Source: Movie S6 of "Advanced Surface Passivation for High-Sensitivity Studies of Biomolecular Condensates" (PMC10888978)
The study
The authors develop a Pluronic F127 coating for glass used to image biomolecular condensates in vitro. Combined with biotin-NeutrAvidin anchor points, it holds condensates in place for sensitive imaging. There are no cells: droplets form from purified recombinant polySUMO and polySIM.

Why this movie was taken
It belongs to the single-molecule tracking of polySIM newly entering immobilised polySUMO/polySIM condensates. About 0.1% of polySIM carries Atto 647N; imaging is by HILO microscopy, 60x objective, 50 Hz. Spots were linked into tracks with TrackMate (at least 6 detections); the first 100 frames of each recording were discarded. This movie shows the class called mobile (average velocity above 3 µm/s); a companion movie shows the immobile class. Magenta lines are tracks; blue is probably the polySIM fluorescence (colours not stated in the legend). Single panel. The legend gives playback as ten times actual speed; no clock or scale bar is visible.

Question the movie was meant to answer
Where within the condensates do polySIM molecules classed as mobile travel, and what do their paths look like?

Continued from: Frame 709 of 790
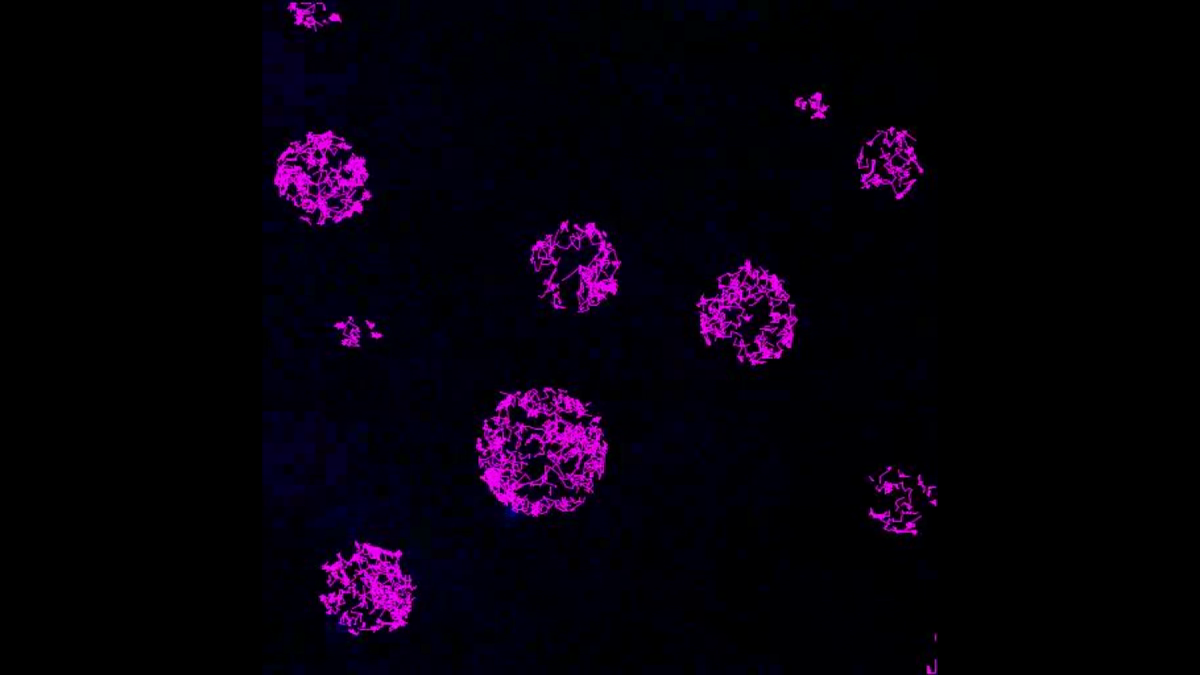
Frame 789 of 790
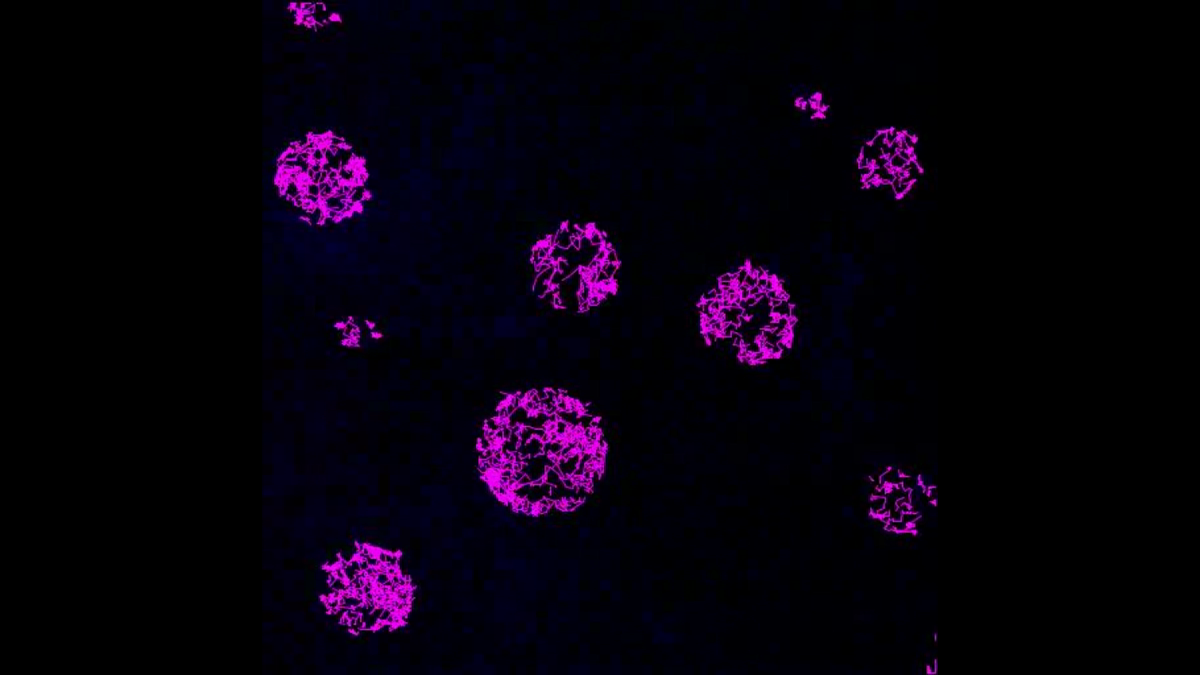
PolySIM is still reaching the condensates as the movie ends, but its mobile tracks add little. The lower-left condensate gains small paths inside, a curved path joins near the lower-left edge of the upper-central one, and short tracks join the two at the far right. Other arrivals stall: signal stays at the upper-left edge of the upper-central condensate for about 20 frames and appears at the right edge of the largest one, and the companion movie logs new immobile tracks at both. The labelled pool is therefore not exhausted, though arrivals remain sparse.

Overall, mobile polySIM travels across nearly the whole disc of the best-sampled condensates, in jagged, folded paths that fit diffusion through a network of short-lived SUMO-SIM bonds. My edge preference for this class needs tempering. A disc's outer half-radius holds three quarters of its area, and per area mobile tracks cover the outer zone only about as densely as the interior, or up to one and a half times as densely. Immobile tracks cover it from about three to more than ten times as densely, so the edge is where polySIM tends to stall. That suggests available binding sites are unevenly spread, although projection leaves true depth unknown. The steady outlines support anchored droplets, and the small site between the two left-hand condensates is probably another.

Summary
PolySUMO and polySIM form a dense network through many weak, short-lived contacts. Anchors hold the droplets to passivated glass, while rare labelled polySIM molecules report movement within them. No clock is visible, so I give frame numbers. At frame 3, signal was sparse and only four sites had mobile tracks. By frame 45, accumulated tracks outlined the smaller condensates as open rings, but tracks in the largest already reached inside. By frame 109, they spread across most of the largest condensate's disc and into two others. A long path crossed the upper-left condensate by frame 209, and paths entered the lower-left interior by frame 309 and the upper-central gap by frame 609. Additions then slowed two- to threefold in both the mobile and the companion immobile class, just after polySIM fluorescence dropped at about frames 603 to 621, so fewer detectable molecules are the likely cause. PolySIM still arrived until the end. The jagged, folded paths fit diffusion with repeated binding and release, but those bonds were not seen directly. Track outlines stayed round and in place, consistent with anchored droplets. Tracks persist on view, so filling discs show accumulated visits, not growing droplets or rising polySIM content.

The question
The movie answers this largely, in projection. Mobile-class polySIM travels almost entirely within round condensate footprints, both near the edge and across the interior. Frame 109 shows this for the largest condensate, frame 409 for the lower-left one, and frame 509 for the upper-left one. At frame 789, mobile tracks cover the outer zone 0.8 to 1.5 times as densely per area as the inner zone in the five large condensates. The companion movie, from the same recording, shows the contrast: immobile tracks cover the outer zone about 3 to 12 times as densely. Mobile paths are mostly short, jagged and folded, with occasional longer stretches and no obvious shared direction. The upper-central and right-central condensates keep small gaps at frame 789. The movie does not establish true depth, because projection overlays droplet top, middle and base. Localisation error may also put some slow molecules in the mobile class.

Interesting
1. The two classes occupy different places: mobile polySIM spreads through the disc, while immobile polySIM lines the rim. More unoccupied SUMO sites near the surface, capture of newcomers on arrival, or contact with the anchored base could explain this. The difference is clear in all five large condensates, its cause uncertain. Repeat with 3D tracking, and compare newcomers with polySIM labelled before the droplets form.

2. Tracks form a dense knot at the largest condensate's lower-left rim by frame 409. It could be a SUMO-rich patch, one molecule rebinding repeatedly, or localisation jitter counted as motion. I am confident of the knot but not its cause. Track identities, mean-squared displacement, fixed-dye controls and a polySUMO label would help.

3. PolySIM returns to the small site between the two left-hand condensates, as mobile tracks at frames 409 and 609 and as immobile tracks from the start. Together the two classes fill one compact patch about a third as wide as the largest condensate. A small anchored droplet seems likelier than a sticky glass patch, with moderate confidence. Image bulk-labelled polySUMO there, and compare polySIM alone on the same coating.

